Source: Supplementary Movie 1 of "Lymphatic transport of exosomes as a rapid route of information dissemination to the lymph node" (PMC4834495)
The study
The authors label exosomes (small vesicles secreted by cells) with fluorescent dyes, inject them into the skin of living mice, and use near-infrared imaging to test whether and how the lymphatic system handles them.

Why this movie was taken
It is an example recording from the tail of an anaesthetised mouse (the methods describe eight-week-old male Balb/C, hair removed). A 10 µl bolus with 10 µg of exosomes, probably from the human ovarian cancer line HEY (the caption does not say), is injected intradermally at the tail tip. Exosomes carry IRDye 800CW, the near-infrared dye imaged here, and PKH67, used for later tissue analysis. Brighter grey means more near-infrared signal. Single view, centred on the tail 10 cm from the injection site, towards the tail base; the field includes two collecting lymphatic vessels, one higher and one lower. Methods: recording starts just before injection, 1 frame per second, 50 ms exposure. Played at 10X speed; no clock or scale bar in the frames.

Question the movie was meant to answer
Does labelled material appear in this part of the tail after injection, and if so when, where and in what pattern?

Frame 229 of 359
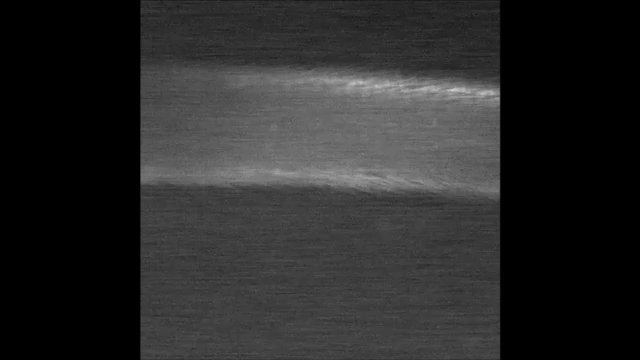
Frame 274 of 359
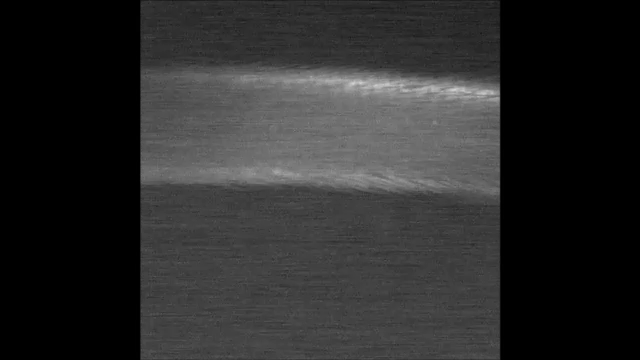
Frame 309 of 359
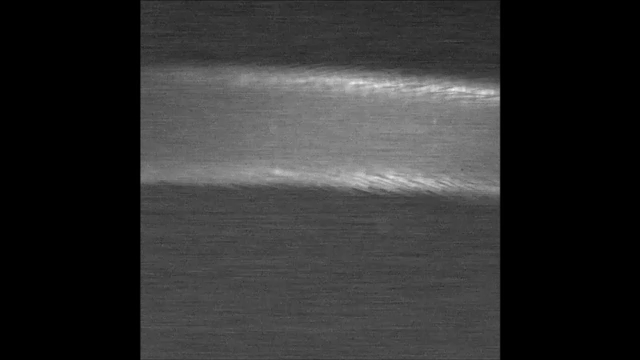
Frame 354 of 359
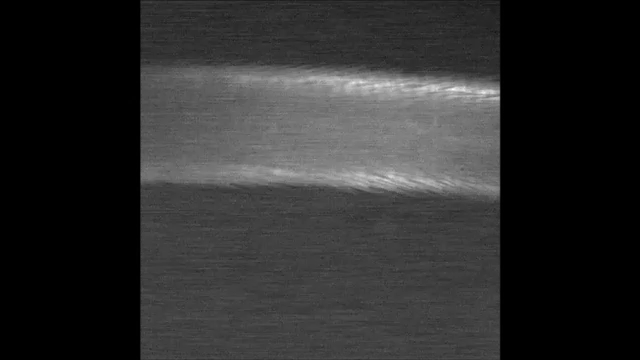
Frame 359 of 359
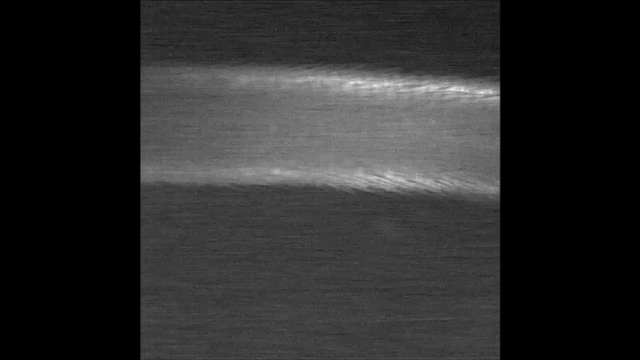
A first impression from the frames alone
The fourth and largest packet loads but is not sent on. Frames: the entry half brightens from about frame 283 to 300, then stays bright to the end, with almost no gain toward the tail base. The third packet left the same stretch about 14 s after it brightened. Filling and ejection are therefore separable in one vessel. Inference: stroke failure, a distended segment held between closed valves, raised downstream resistance, or label retained on the wall. A hold lasting over a minute could mark the start of pump failure or a load-dependent inhibition of pumping. The movie ends too early to separate this from a long pause.

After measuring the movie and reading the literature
Last lymph packet parks until the movie ends
The last and brightest of four pulses of dye-labelled vesicles entering a mouse tail lymph vessel stops part-way and stays for about a minute; the first, faintest pulse also stopped, and the movie ends before another pulse would have been due.

The first reader's observation is real, in one vessel of one mouse. Four pulses of label enter the lower vessel, which the caption calls dominant, at frames 7, 84, 186 and 287. The fourth is the largest, with a maximum gain of 34 grey levels against 27 for the third. It arrives as a moving front, fills the entry half to mid-field and stops. Its raw total then falls by 3% and its centre stays still. The exit gains +3.7 raw levels against +14.4 for the third packet. Most of that small rise looks like scattered light, being nearly simultaneous and spread across the tail. Motion, offset change and saturation do not explain the step.

The hold is not proven perfectly tight. The vessel core loses about 7% of its step, and a subtracted trace loses 18%, although it drifted at the same rate before the packet came. A slow loss of a few percent remains possible.

The proposed meaning is weaker. Two of four packets stop in the field, the first and the fourth; two of four reach the exit; only the third clears the entry half. The first packet was the smallest, so a heavy load is not needed to stop one. It is an imperfect comparison: its signal kept rising slowly, it stopped elsewhere, and the tail was still drifting. The second packet reached the exit but left a lasting step along the vessel, and the third left some label in the exit half. Label that stays between events is therefore usual here. The movie also stops 72 frames after the fourth arrival, less than all three earlier intervals (77, 102, 101). Nothing was overdue. Stop-and-go lymph transport, caught in a pause, is the simplest account. Filling and onward release are separate events; that release failed is not shown.

The cause of the pause is untested. Walls, valves and pressure are not visible, no trustworthy beat was found, and no later frames exist. The second packet enters just as the tail shifts, so handling may drive some pulses. Label fixed to the wall remains possible, but the third packet left almost nothing where the fourth sits.

The source paper counts packets and plots vessel traces; I found no description of one that stops. Pulsed lymph flow with long intervals is known: work in mice cites 5 to 85 s, and resting human legs show about one packet every two minutes. What is left is one clear example. The node movie cannot test it. A few more minutes of recording might have settled it.

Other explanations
1) Stroke failure, load-dependent inhibition or early pump failure: about 0.10. For: P4 is largest, hardly declines, and P3 passed. Against: the smallest packet also stopped (1 of 1 small loads) and the hold is shorter than 3 of 3 earlier intervals. Wall motion and pressure not recorded; not excluded.
2) Label stuck to the wall or leaked into tissue: about 0.10. For: P2 left a lasting step along the vessel (+19 in the core), P3 left +10 in the exit half, and the paper reports vessel signal for up to 6 h. Against: P3 left only about +1 in the entry core where P4 sits, and P4 arrives as a moving front with a sharp plateau.
3) Slugs pushed from outside (injection, handling, movement): about 0.08 as sole cause; overlaps with the best explanation. For: the tail shifts about 2.6 px at frames 80-86 as P2 enters, 1 of 4 packets; P1 also enters during slow drift. Against: no such shift at P3 or P4.
4) Motion, gain, saturation or display artefact: under 0.02.
5) Continuous through-flow at raised concentration: unlikely; P2 and P3 were readily seen at the exit and P4 was not.

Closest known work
Nearest: PMC4932526 (passages opened), Doppler OCT of mouse popliteal afferents. Pulsatile flow in 37 of 47 measurements, mean interval 19.8±2.7 s, 4 with oscillation but limited net transport; cites Kwon et al. for 5 to 85 s. Same: lymph moves in pulses separated by pauses that can exceed a minute. Differs: flow speed at one point; no bolus followed, no exosomes. What is left as new: one traced bolus parked in a tail vessel, 2 of 4 packets, one mouse.
PMC3744037 (passages opened): same senior author, rat tail; arrival and steady-state packet rates and velocities; no held packet in the passages read.
PMC6639358 (passages opened): mouse-tail pump failure after surgery; contraction creates NIR packets, and sinuses stay visible while tubular parts fade, so static bright stretches can be anatomy.
PMC4785392 (passages opened): valve opening and closing with contraction, about 6.5/min.
PMC9117968 (passages opened): resting human leg 0.5±0.2 packets/min.
PMC4531072 (passages opened): aged rat vessels beat up to 70% less often; no parked bolus in the passages read.
A check found no paper, by title or opening, on exosomes inhibiting collector pumping.

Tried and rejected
Slow onward loss of P4: raw -3%, vessel core about -7% against a quiet-control drift of -1.1 levels, mid-tail-subtracted -18% but with the same slope before the packet; a large loss is rejected, a few percent is not. Small regular beats during the hold: spectral peaks differ between regions and hold little of the entry-strip power, so neither beating nor rest is shown. Tail motion, offset and saturation as the cause of the step: rejected. One common stopping place for P1 and P4: not supported. A clean static hold for P1: only partly supported, since its signal rises slowly across the field.

